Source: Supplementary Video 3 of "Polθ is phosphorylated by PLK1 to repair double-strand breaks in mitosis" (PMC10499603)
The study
The authors ask when in the cell cycle the repair polymerase Polθ gathers at DNA breaks in human cells, how this is regulated, and how it differs between normal cells and cells lacking homologous recombination, a major break repair pathway.

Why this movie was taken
It follows living BRCA2−/− cells, which are deficient in homologous recombination, through the cell cycle. They are human RPE-1 retinal epithelial cells, also lacking TP53 and endogenous POLQ, expressing GFP–Polθ (green; local accumulations are called foci) and mCherry–PCNA (red; its changing pattern marks cell cycle phase, with PCNA foci marking S phase). The caption mentions no drug treatment. Single panel, spinning-disk confocal, 40× objective, one frame every 10 min; the printed clock runs from 0 to 960 min. A phase label is printed at bottom right (S in the first frame, G1 in the last). The scale bar is probably 5 µm (the paper's default; not stated for this movie).

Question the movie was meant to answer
In cells lacking BRCA2, in which cell cycle phases are Polθ foci present, and how do they change over time?

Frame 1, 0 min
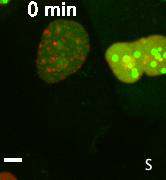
Each nucleus here must copy its genome and repair breaks without BRCA2, which normally loads RAD51 onto resected DNA ends for homologous recombination. Polθ offers another route, annealing short matching sequences in single-stranded overhangs and extending them, at the cost of small deletions. Cells lacking recombination are known to depend on it. GFP–Polθ, the only Polθ these cells are expected to make, reports where the polymerase gathers. PCNA, the clamp that tethers replicative polymerases, reports cell cycle phase. The film asks when Polθ collects on damage as the cell moves from S phase through division; with no drug mentioned, that damage is presumably spontaneous.

The whole nucleus on the left is replicating: PCNA is concentrated in scattered spots, several near the nuclear edge, a coarse pattern suggesting mid-to-late S phase and matching the S label. Its Polθ is dim and mostly spread through the nucleoplasm, with only faint patches and no strong foci, so little is visibly gathered at breaks.

The neighbouring two-lobed nucleus, or touching pair, has more of both proteins, largely diffuse PCNA and large round Polθ bodies. It is probably outside S phase, but those bodies could be repair sites or aggregates from high expression.

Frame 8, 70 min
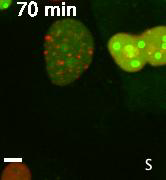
The replicating nucleus is progressing toward the end of S phase. Over 70 min its PCNA goes from many spots on a mottled background to fewer, more distinct ones, with several at the nuclear edge. In other mammalian cells this pattern marks late replication of heterochromatin, much of it at the nuclear periphery, and PCNA leaves a site once copying there is finished, so the spots shift as old domains complete and new ones fire. Polθ remains mostly diffuse, with only soft central patches that do not sharpen into lasting foci or coincide with the PCNA spots. Either few breaks are engaging Polθ yet, or its recruitment is held back during S phase; this movie alone cannot separate these.

In the brighter neighbour, two touching Polθ bodies appear to coalesce into one oval body, while others keep their round shape for the whole interval. This favours condensates or aggregates from high expression over individual repair sites, although two bodies overlapping in depth could look similar.

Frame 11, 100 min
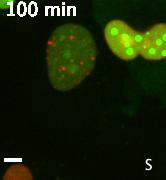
The replicating nucleus is nearing the end of S phase. Its PCNA thins from over a dozen spots to a handful, with the small ones fading first, while a few larger clusters persist, including one at the nuclear edge. Most late domains in view have probably finished copying and released their clamps. A spot near the upper end becomes prominent only at 100 min, so it may be a late-firing domain, or one moving into focus.

Polθ still forms no sharp foci, but two soft, rounded patches persist through the interval and a fainter one lies above them. Their breadth and lack of PCNA make nucleoli a plausible explanation, more so than individual breaks; without a nucleolar marker this is a guess. As replication winds down, then, no clear Polθ response to damage has begun.

In the neighbour, the oval Polθ body rounds up within 10 min and stays single, as a fused liquid-like droplet would. Yet it then covers about 40% less area than the original pair, more than the roughly 20% expected if two equal spheres merged. One body slipping behind the other or out of focus is at least as likely, so this event says little about whether the bodies are liquid.

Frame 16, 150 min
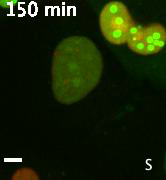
The left nucleus is completing DNA replication and entering G2. PCNA spots drop out one by one until, by 130 min, three sites dominate: one at the nuclear edge, one in the upper interior and the lower cluster. These then fade, leaving PCNA almost uniform at 150 min with faint remnants, although the label still reads S. As the last domains finish, their clamps are presumably unloaded, a job known to depend largely on ATAD5, and PCNA returns to the nucleoplasmic pool.

Polθ does not change with this: the same soft patches persist, without sharp foci. Finishing bulk synthesis therefore does not immediately trigger visible Polθ recruitment; any breaks left unrepaired without BRCA2 may engage it later.

In the neighbour, a small Polθ body meets a larger one by 110 min, stays attached through 140 min and appears merged at 150 min. Others cluster in the opposite lobe but remain distinct, so these condensates, if that is what they are, probably fuse slowly or only sometimes.

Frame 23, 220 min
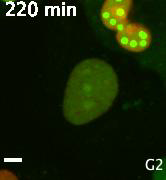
The left nucleus has entered G2 with its genome copied. The last PCNA remnants fade by about 160 min, the label changes to G2 at 170 min, and PCNA then stays even through the nucleoplasm, so no clusters of replication forks remain visible. CDK activity in G2 is known to promote end resection, which would expose the single-stranded overhangs Polθ uses. Even so, through about 50 min of G2, Polθ gathers into no sharp foci and the same broad patches persist. A shortage of polymerase is unlikely to explain this, because diffuse nuclear Polθ is about a quarter brighter than in the first frame while PCNA has barely changed. Either there are few breaks, or something still restrains Polθ, perhaps RPA covering the overhangs or RAD52, which impedes Polθ through interphase in other cells (PMC12426944); too few molecules per site to detect is also possible.

In the neighbour, the body I read as merged at 150 min elongates into two touching bodies by 170 min and separates by 200 min, so it was probably two bodies touching or overlapping in depth. Other bodies also pair without clearly fusing. This weakens the liquid-droplet reading, though aggregates or slow-fusing condensates remain possible.

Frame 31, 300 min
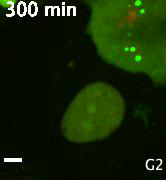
The neighbouring cell has probably entered mitosis. Both of its nuclear compartments, which look separate by 290 min, lose their boundaries within the next 10 min, and diffuse Polθ floods a cytoplasm that was dim before. Such synchrony suggests two nuclei, or two lobes, in one cytoplasm, responding to the same CDK1 activity that is known to drive nuclear envelope breakdown. Simultaneous nuclear rupture is possible, as no chromosomes are marked. Most PCNA has also dispersed, leaving a central patch of unclear nature.

Several round Polθ bodies survive, fewer and smaller in this plane; some may have dissolved or moved out of focus. Because they keep their shape after the nucleus opens, they look more like self-assembled Polθ than repair sites that depend on intact nuclei, though attachment to chromosomes cannot be excluded.

The tracked nucleus, about 130 min into G2, keeps even PCNA and the same soft Polθ patches. G2 alone has still not produced sharp Polθ foci here.

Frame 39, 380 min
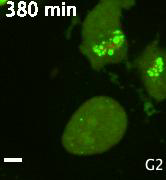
The tracked nucleus has begun gathering Polθ into small, sharp foci while still in G2. One interior focus is faintly visible by about 330 min, persists and brightens by 380 min, and fainter points appear near the nuclear edge. PCNA stays even, so these are not replication clusters. Without BRCA2, resected breaks left over from S phase may be accumulating Polθ, perhaps aided by rising CDK or PLK1 activity, but no break marker confirms this. Polθ's restraint in G2 was therefore temporary here.

The neighbour's division confirms mitosis: residual PCNA signal, probably at chromosomes, aligns as a single plate by 340–350 min, then lies as two masses as the cell cleaves at 370 min. Only ten minutes later, each daughter carries a cluster of many Polθ bodies around its probable chromosome mass, where few were visible before. Falling CDK activity at mitotic exit may permit reassembly, though bodies carried in from other focal planes could contribute.

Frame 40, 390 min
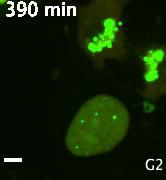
The two daughter cells are drawing their dispersed Polθ back into the bodies around their probable chromosome masses. Within 10 min the cytoplasmic Polθ drops sharply while the bodies swell and crowd into nearly continuous clusters. This coupled loss and gain supports reassembly from the soluble pool over bodies simply carried in from other focal planes. PCNA lingers in the cytoplasm, so bulk nuclear import alone does not explain it; Polθ is probably self-assembling or binding chromatin as mitotic kinase activity falls and phosphatases act. The synchrony between sisters fits a cell cycle switch, and the amounts look too large for breaks alone.

The tracked nucleus, about 220 min into G2, now has four sharp Polθ foci where one was clear before; the interior one probably persists. PCNA stays even, so Polθ is probably collecting at leftover breaks as G2 advances, although foci moving into the imaging plane could add to the count.

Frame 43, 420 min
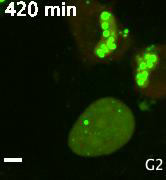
The G2 nucleus is turning its Polθ foci over rather than simply adding more. Of the four sharp foci, the upper interior one brightens at 400 min, dims by 410 min and is no longer evident by 420 min, while the one nearest the left edge probably persists and grows into a single dominant focus. Several fainter points remain. This could reflect sites being repaired while one lesion, or a cluster of lesions, recruits more Polθ; self-assembly is also possible, and movement through focus could explain some losses. PCNA stays even, so G2 continues.

The daughter cells are probably rebuilding their nuclei. A diffuse Polθ halo becomes clearer around the bodies by 410–420 min, as expected if a new envelope is importing protein, although much PCNA is still cytoplasmic. The crowded bodies resolve into rounder, more separate ones, probably through rounding and chromatin decondensation. A few small bodies beside the upper daughter's main cluster may have been left outside its nucleus.

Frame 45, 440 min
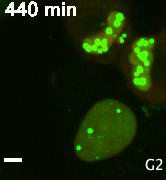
The G2 nucleus, about 270 min after leaving S phase, is now building up Polθ at a few sites where it was only faint before. The points near its upper end and lower left edge brighten at 430 min, and the edge one grows further by 440 min, while the dominant focus persists. Gradual growth at similar places favours continued recruitment over drift into focus. Diffuse nuclear Polθ, after rising or holding steady until now, begins to fall, by nearly a tenth since 420 min, while PCNA stays even and barely changes in level; the foci may be drawing on this pool. Other points stay faint, perhaps because lesions differ in resected DNA or larger assemblies capture Polθ better.

The daughter nuclei are expanding and regaining import: PCNA rises around the Polθ bodies as the cytoplasm dims. Both nuclei are lobed, and the upper one narrows to a waist. At 430 min a string of small bodies links this waist to the outlying group, then mostly disappears. Trailing or mis-segregated chromatin could explain this, as could cytoplasmic Polθ aggregates; without a DNA marker it stays a guess.

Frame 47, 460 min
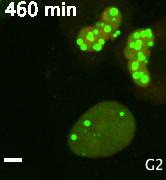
The G2 nucleus is holding Polθ at a few stable sites. Its three bright foci and the faint one at its lower edge turn with the nucleus, nearly keeping their mutual spacing, so they are probably anchored to chromatin rather than drifting freely. The left-edge focus grows to rival the dominant interior one, while a few tiny central points persist without enlarging. PCNA stays even, about 290 min into G2. Leftover breaks that are slow to repair without BRCA2 would fit such long-lived foci, but so would Polθ assemblies seeded on chromatin.

The daughter nuclei keep rebuilding: PCNA strengthens inside them as the cytoplasm dims, consistent with continuing import. As the upper nucleus broadens, its crowded Polθ mass separates into discrete round bodies, probably carried apart by expanding chromatin. At its far tip, two touching bodies become one round body by 450 min, suggesting fusion, though overlap in depth remains possible. The outlying bodies remain beside the waist without a visible PCNA halo, favouring cytoplasmic aggregates over a micronucleus that imports well.

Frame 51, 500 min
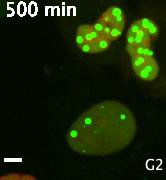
The daughter nuclei are consolidating Polθ into fewer, larger bodies as they expand and keep accumulating PCNA. In the upper nucleus, a pair on the lower edge and another near the waist touch by 490 min, and each pair is a single round body at 500 min. In the other daughter, two bodies near the lower tip become one large oval at 490 min. Repeated contact, joining and rounding revives the slow liquid-like fusion reading, though overlap in depth could mimic some cases. The outlying bodies now abut a large body at the nuclear margin, so they may lie in an out-of-plane lobe, or the swelling nucleus may have reached them.

The G2 nucleus, about 330 min into G2, is gathering its Polθ into a few long-lived sites at the apparent expense of the diffuse pool. Its three main foci persist, the two left ones rounder and larger, while the central points fade and a faint edge point appears by 480 min. Diffuse nuclear Polθ has meanwhile fallen by about a quarter since 420 min with PCNA level and even, so this is not a general loss of nuclear signal. Capture by the foci fits, though Polθ degradation could contribute. Mitosis has not begun.

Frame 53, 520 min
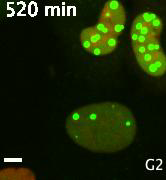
The G2 nucleus, about 350 min after leaving S phase, is keeping its established Polθ sites rather than seeding new ones. The nucleus turns by roughly 25–30° while its three main foci nearly hold their spacing, further evidence that they are anchored to chromatin or another nuclear structure. The two large foci persist; the smaller third one looks dimmer at 520 min, and the faintest central points are gone, though loss of focus could explain both. With PCNA still even, neither wholesale repair of these sites nor mitotic entry is visible.

In the daughter nuclei, Polθ bodies continue to coarsen, but selectively. The unequal pair at the upper nucleus's tip closes into one round body by 520 min, and an oval in the sister rounds up by 510 min, consistent with slow liquid-like fusion. Yet the small body at the upper nucleus's margin stays distinct, and touching bodies in the sister separate, so contact or overlap alone does not guarantee fusion. The sister's waist becomes shallower, as if its nucleus is still reshaping after division.

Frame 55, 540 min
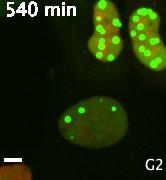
The tracked nucleus keeps its Polθ at the same few G2 sites, about 370 min after leaving S phase. Its third main focus is sharper and brighter again at 540 min, so the dimming I noted at 520 min was probably a focus fluctuation and not repair. All three foci turn with the nucleus, but their spacings shorten by up to about a tenth. The nucleus may be tilting or deforming, or its chromatin shifting. Two faint points near the edge also persist without growing, and even PCNA gives no sign of renewed replication or mitotic entry.

In the daughters, the nuclei are changing shape faster than their Polθ bodies merge. The upper nucleus's broad side lobe narrows to a bulge without Polθ bodies as the nucleus straightens, and bodies beside it realign, presumably carried by the moving nuclear interior. In the sister, two lower bodies come into contact and an unequal pair draws closer. None of these pairs rounds up, again pointing to slow or selective fusion.

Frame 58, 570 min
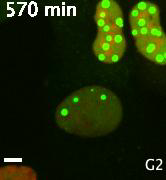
The tracked G2 nucleus, about 400 min after leaving S phase, keeps three Polθ foci, but they no longer behave alike. The left-edge focus stays large and the right-hand one brightens, while the middle focus loses about a quarter of its signal by 570 min. That could be the start of Polθ release, as at a finished repair site, but the foci also shift relative to each other beyond simple rotation, so tilting or deformation may have moved it out of plane. The lower-edge point fades similarly. Diffuse Polθ is now about a third below its level at 420 min, although PCNA holds its level. If the foci have captured this Polθ, they are large assemblies, probably holding more than a few break ends would need. PCNA stays even, with no mitotic entry.

In the daughters, fusion again looks selective. In the sister, the two lower bodies meet, form a bar by 560 min and shorten to a compact oval at 570 min, and an oval at its upper end rounds up, as viscous droplets would. In the upper nucleus, a touching chain instead spreads into discrete bodies as the nucleus reshapes, so these were only neighbours, probably held apart by chromatin or surfaces that resist merging.

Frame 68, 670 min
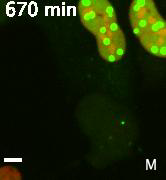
The tracked cell sheds most Polθ from its large foci before its nucleus opens, then enters mitosis about 430–450 min after leaving S phase. The middle focus is nearly gone by 590 min and the right-hand one by 610 min; the largest stays strong to 600 min, then loses over half its signal by 610 min, as the nucleus shrinks and indents, probably in prophase. Nucleoplasmic Polθ brightens over these frames while PCNA does not, which favours release into the nucleoplasm over foci merely leaving focus. Rising mitotic kinase activity may drive it. By 620 min the outline is gone and dilute Polθ fills the cell, as expected when CDK1 drives envelope breakdown.

Two small, sharp foci and a fainter third remain at 620–630 min and two at 640 min; only faint traces are left at 650–660 min, then one bright focus and several faint points appear at 670 min. Chromosome movement through the focal plane could explain this flicker. These foci probably mark breaks left unrepaired on chromosomes, where PLK1 phosphorylation of Polθ promotes its recruitment (PMC12661054), but without break or DNA markers, surviving assemblies remain possible.

In the daughter nuclei, one oval body rounds up by 590 min, whereas other touching bodies remain lobed.

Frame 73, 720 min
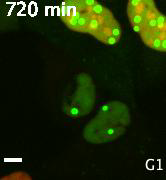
The tracked cell has divided and is rebuilding two G1 nuclei, each with concentrated Polθ. Polθ leaves the cytoplasm to coat two separated chromosome masses by 680 min, and these smooth and expand into nuclei by 710–720 min. PCNA stays faint there, so Polθ probably binds chromatin before bulk import recovers, as mitotic kinase activity falls. The brighter neighbour showed the same sequence, so high expression is not needed for the switch, though it may make the bodies more numerous.

A sharp point on the lower mass at 680 min lies near the mitotic focus and persists into G1, so Polθ and perhaps its lesion may have been inherited. The upper daughter's focus is clear at 690 min, enlarges, and sits beside the main mass before joining a dim side lobe, possibly lagging chromatin. A second focus brightens in the lower daughter from 710 min. New recruitment or self-assembly could explain it, as could movement into focus.

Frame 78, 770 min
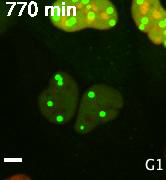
The new G1 daughters are gathering Polθ into discrete foci. Within 10 min the left daughter adds four points to its one bright focus, and its sister adds a third. Most then grow through 740–750 min while diffuse Polθ dims. In the left nucleus this dimming is largely dilution, because the nucleus in view expands about 1.5-fold. Its sister expands only about a tenth yet dims by nearly a quarter, so there Polθ probably does move from the diffuse pool into foci. PCNA rises evenly in both nuclei despite the expansion, consistent with recovering import and no replication. The foci may be lesions carried through mitosis without BRCA2-dependent repair; in other human cells, BRCA2 loss leaves DNA under-replicated and 53BP1 bodies form in the next G1 (PMC5597640). Their round growth would also fit Polθ self-assembly on chromatin.

In the left nucleus, two small foci converge, look like one by 760 min, and touch the upper-tip focus at 770 min. This suggests clustering or fusion, so fewer foci need not mean repair. The sister's third focus shrinks by 770 min, through Polθ release or drift out of plane.

The left nucleus's side lobe fills out into one rounded nucleus, so I now favour uneven nuclear reassembly over lagging chromatin.

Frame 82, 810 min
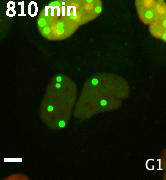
The new G1 nuclei are keeping most of their Polθ in a few long-lived foci while losing the smallest. The sister's third focus, already shrinking at 770 min, is a pinpoint at 780 min, barely detectable at 790 min and gone by 800 min, while its two larger foci persist. Stepwise fading fits Polθ release, as after repair, or transfer of Polθ to larger assemblies; loss of focus remains possible.

In the left nucleus, the upper-tip focus and the body touching it become distinguishable again at 780 min, draw apart by 790–800 min and stay distinct through 810 min. Their contact was therefore transient or an overlap in depth. The two small foci that had already converged, however, remain a single body, so clustering or fusion there may be real. The touching pair parts as the nucleus loses its side notch and elongates, so reshaping chromatin may have moved them apart. With PCNA still even and faint, G1 alone has not yet cleared the larger foci, as expected for slowly repaired lesions or stable self-assembled Polθ.

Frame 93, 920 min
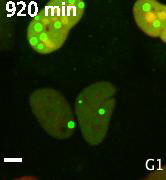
The G1 daughters are now dismantling most of their Polθ foci one at a time. In the left nucleus, the smaller of the upper pair nearly vanishes by 860 min; its partner and the mid-nucleus focus shrink steadily and are gone by 900 min. Only the lower-end focus remains, the one already bright when this nucleus formed, and it is as large as before or slightly larger. Here the largest focus outlasts the smaller ones, but size does not set the order in the sister: its two foci start nearly equal, yet the upper one shrinks from about 840 min to a pinpoint by 920 min while the other persists. The larger G1 foci can therefore be cleared, each on its own schedule.

Gradual shrinkage in place favours Polθ release over drift out of focus. Polθ may leave as each lesion is repaired, perhaps by end joining, but the largest assembly in the left nucleus could also be drawing material from smaller ones. The sister's diffuse Polθ rises by about a fifth with little change in PCNA, which fits release. The left nucleus's rises less despite losing more foci, so new synthesis or import could contribute too. PCNA stays even, so the clearing precedes any visible replication.

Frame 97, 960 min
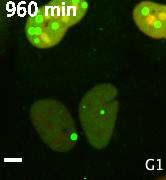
The sister nucleus is now releasing Polθ from its last large focus too. That focus shrinks at each step from 930 min and by 960 min has less than half its area at 920 min, while the upper pinpoint dims further but remains faintly visible. No focus in this nucleus grows in exchange, which weakens the idea that large assemblies feed on smaller ones. Instead its diffuse Polθ rises by about a tenth while PCNA barely changes, as expected if the focus returns Polθ to the nucleoplasm, probably as its lesion is repaired; new synthesis could add to the rise. The left nucleus's lower-end focus stays large and bright, and its diffuse Polθ does not rise, so bleaching or a shared G1 signal cannot easily explain the loss; timing seems set at each site. PCNA remains even, so replication has not visibly restarted.

In the upper neighbour, two Polθ bodies touch by 940 min but have not rounded up.

In this one tracked lineage, then, sharp Polθ foci are not evident in late S phase, appear well into G2, mostly dissolve just before mitosis, persist sparsely through it, expand in early G1 and mostly disappear over the following hours.

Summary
Without BRCA2, these cells cannot rely on homologous recombination, so breaks left by replication may need Polθ. PCNA follows replication while GFP–Polθ shows where the polymerase concentrates. In the tracked cell, late replication sites finished by about 160 min while Polθ stayed in soft, diffuse patches. Polθ remained unfocused through early G2, then formed sharp foci from about 330 min. A few grew and persisted for hours, apparently anchored within the nucleus, while diffuse Polθ fell by about a third from 420 to 570 min with PCNA level. The foci shrank one after another from about 560 min and lost most of their Polθ by 610 min, before the nucleus opened by 620 min. Small foci appeared intermittently until 670 min. By 680 min Polθ coated the separated chromosome masses. New foci grew in early G1, and most shrank from about 800 to 960 min. Gradual loss fits release after repair, but no break marker confirms it. A brighter neighbour carried many round Polθ bodies before and after its division, probably partly self-assembled, so not every Polθ accumulation can be read as a repair site.

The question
The movie answers this partly. In the tracked lineage, sharp Polθ foci are not evident in the late part of S phase filmed (0–160 min) or in early G2 (to about 320 min). They appear at about 330 min, grow until about 500 min, become few and small in mitosis (620–670 min), and expand in early G1 (720–770 min). By 960 min one daughter keeps a large focus, while its sister has a shrinking focus and a pinpoint. Early S phase was not seen, and one lineage in one focal plane cannot establish how typical this is. The brighter neighbour is an exception, with bodies throughout. Two companion movies help. In another BRCA2−/− cell (Supplementary Video 5), foci likewise grow in G2, mostly dissolve at mitotic entry, stay few in mitosis and enlarge in G1; both daughters then clear theirs within about 3 h of division. In one BRCA2-proficient cell (Supplementary Video 2), sharp foci are absent from late S and G2 but present in mitosis and G1. It was treated with aphidicolin, so the comparison only suggests that G2 foci depend on losing BRCA2.

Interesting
First, Polθ foci appear about 170 min after PCNA foci vanish, and mitosis follows only 430–450 min after S phase. Slow break processing, checkpoint signalling or restraint by RAD52, which impedes Polθ in interphase in other cells (PMC12426944), may explain the delays. The lag is clear in this cell; its cause is uncertain. Imaging γH2AX or RPA reporters with and without ATR, CDK1, PLK1 or RAD52 inhibition, across many BRCA2-positive and -negative cells, would test this.

Second, Polθ coats separated chromosomes while PCNA is still faint there, and the neighbour shows similarly rapid recovery. Polθ may bind chromatin broadly as mitotic kinases fall. I am fairly confident of the timing, less so of the mechanism. A DNA marker, phosphorylation-site mutants and forced kinase inactivation would help.

Third, foci and diffuse Polθ appear to exchange: the pool falls as G2 foci grow and rises in the sister nucleus as its G1 foci shrink. The same inverse change occurs in the other BRCA2−/− cell, so I am fairly confident of it, though the brightest foci saturate and hide their true content. A few foci drawing down so much Polθ suggests large assemblies, perhaps seeded at damage; PARP1 can concentrate Polθ with DNA in liquid-like condensates in vitro (PMC11236980), so self-assembly and repair need not be alternatives. Sisters clear them unevenly, one large focus remaining bright, so lesions or assemblies may differ in stability. Combining 53BP1 imaging, photobleaching, z-stacks and endogenous-level tagging could distinguish these.

